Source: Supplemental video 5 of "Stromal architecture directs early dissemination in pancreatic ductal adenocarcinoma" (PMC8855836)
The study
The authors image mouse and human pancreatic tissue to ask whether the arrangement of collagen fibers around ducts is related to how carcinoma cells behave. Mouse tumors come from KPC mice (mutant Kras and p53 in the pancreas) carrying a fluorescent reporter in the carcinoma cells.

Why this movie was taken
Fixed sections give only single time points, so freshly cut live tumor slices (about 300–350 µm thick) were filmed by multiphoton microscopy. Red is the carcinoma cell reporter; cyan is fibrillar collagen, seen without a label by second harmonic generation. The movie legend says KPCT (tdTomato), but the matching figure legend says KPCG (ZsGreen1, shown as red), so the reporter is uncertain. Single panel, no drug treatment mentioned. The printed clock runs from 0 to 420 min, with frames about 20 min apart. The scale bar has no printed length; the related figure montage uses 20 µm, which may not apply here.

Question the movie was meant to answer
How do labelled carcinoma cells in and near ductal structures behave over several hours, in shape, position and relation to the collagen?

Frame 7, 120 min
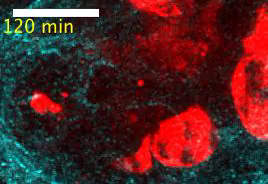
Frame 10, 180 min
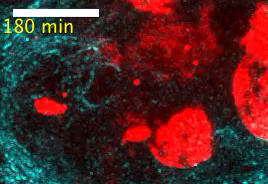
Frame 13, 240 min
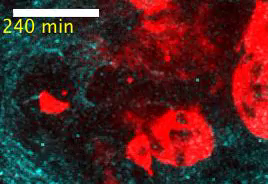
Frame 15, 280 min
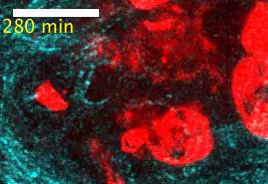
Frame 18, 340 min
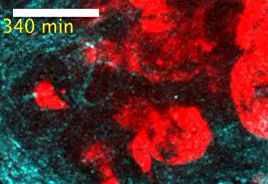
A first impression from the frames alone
A carcinoma cell beside the cluster repeatedly reaches into stroma and withdraws, ending packed into the cluster: possible reversible or failed extrusion. Seen: the cell sends out a foot (100-140 min), gathers on the flank (160-180), extends again (240-260), compacts (280-300), lengthens and spreads broadly (340-360), pulls back (380), extends spikes (400), and forms part of a smooth cluster outline at 420. Known: KRAS-driven extrusion is usually described as one-way exit. Inference: a cell outside the duct outline may stay adhesive and return, so a fixed section could count a temporary state as extruded. Alternatively, the small profile is a moving process of a cell joined to the cluster at another depth, or two cells alternating in the plane.

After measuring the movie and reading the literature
Cell beside tumor duct reaches out, pulls back
One pancreatic cancer cell on the edge of a tumor cluster changes shape and appears to push out and pull back three times over seven hours, but one optical plane cannot show that it ever left the cluster or rejoined it.

Whether this cell left its cluster and came back cannot be tested here: the movie gives one plane, no nuclear or membrane label and no frames after 420 min. What can be counted is three extension episodes in one flank profile, and no demonstrated exit or return.

The cell's restlessness is probably real. It begins as an oval beside the cluster, sends a foot down and left (frames 6-8), loses it and gathers higher (9-10), points outward (13-14), rounds up (15-17), spreads (18-21) and ends compact (22). Its in-plane area varies with a coefficient of 0.43, against 0.18 for the single detached cell in the field.

Several measurements weaken this. The first foot is dim: reach rises at threshold 130 but falls at 170. Reach at the end, 25.7 um on an inferred scale, is not smaller than at the start. The fiber pattern shows an early change of plane. The second extension coincides with a jump in collagen brightness, and the third touches another red body. Changes in the cell also covary with changes elsewhere, and consecutive collagen correlation is too insensitive to rule out small focus shifts.

The ending needs correction. The outline does smooth at frame 22 (solidity 0.67 at frame 20, 0.89 at 22), but a dark notch persists and much of the upper edge belongs to a second body that brightened throughout. The cell lies against the cluster at the last frame; joining it is not shown.

Nor is it shown to have been free. A gap appears in frames 2-5, but a dim body touches both profiles in frame 1. Fig. 3D marks this cell as partially extruded and still connected, from authors who collected z-stacks. They could settle the matter.

None of five other movies shows a cell returning to a duct. In movie 3 both detached cells change shape reversibly, which the paper reports. In movie 8 the three cells that leave early stay out.

My reading (inference, about 60%) is an attached, partly extruded cell that probes the stroma. Extend-and-retract behavior of attached edge cells is known from breast cancer spheroids; what remains is one example in a live pancreatic tumor slice. The paper uses the movie as evidence of extrusion and does not discuss withdrawal in the passages read; the movie shows no completed exit by this cell. That is a modest caution, limited to this cell.

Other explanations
(a) Two or more cells or processes alternate in the plane: 22%. For: fragment splits at frame 9 and vanishes by 10; body jumps up; in-plane area ranges 108-456 um2; other red bodies enter from above and lower left. Against: usually one bright body, followable between most frames.
(b) A separate cell that returned and re-adhered (first reader's reading): 8%. For: dark gap at frames 2-5, later contact, smoother last outline. Against: authors call it connected; notch remains; a second body forms much of the outline; final reach is not smaller than at the start; nothing after 420 min.
(c) Mainly focus, drift or display: 10%. For: early fiber change, SHG step at frames 13-14, SHG arc over the cluster in frames 14 and 22, covariation with other regions. Against: shapes such as the foot, fragment and spikes are new outlines not seen in the left cell; SHG pattern is stable over frames 6-10 (0.91-0.93), though this is a weak focus test.

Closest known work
Nearest: PMC10605924 (opened). Breast cancer spheroids in collagen send 30-100 um protrusions through basement membrane that extend and retract at about 21-25 um per hour before invasion. Same: an attached edge cell extends and retracts. Differs: culture, thin processes. What is left as new is only one example in a live KPC tumor slice.
PMC8855836 (source, opened): same cell, read as partial extrusion still connected; reversal not discussed in passages read.
PMC5051642 (opened): Twist1-positive mammary cells keep junctions and adhesive capacity while disseminating; no return found in passages read.
PMC8496789 (opened): rounded zebrafish epidermal cells are retained and reintegrated; trafficking mutant, not stromal exit.
PMC6176993 (opened): collective-to-single-cell plasticity; only the reference list matched my search words.

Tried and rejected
Threshold bridge as a test of attachment: jumps between 65 and 220, not used. Circle-fit reach: threshold-dependent, the fit shrinks late and the sector can clip cluster edge; approximate. Smooth incorporation at 420 min: rejected because of notch and dim second body. My earlier use of the negative left-cell correlation as evidence against focus change: withdrawn; a significant covariation is rather a warning. SHG correlation as proof of constant focus: downgraded, since it hardly registers the step at frames 13-14. Re-entry in movies 2, 3, 4, 7, 8: none seen.

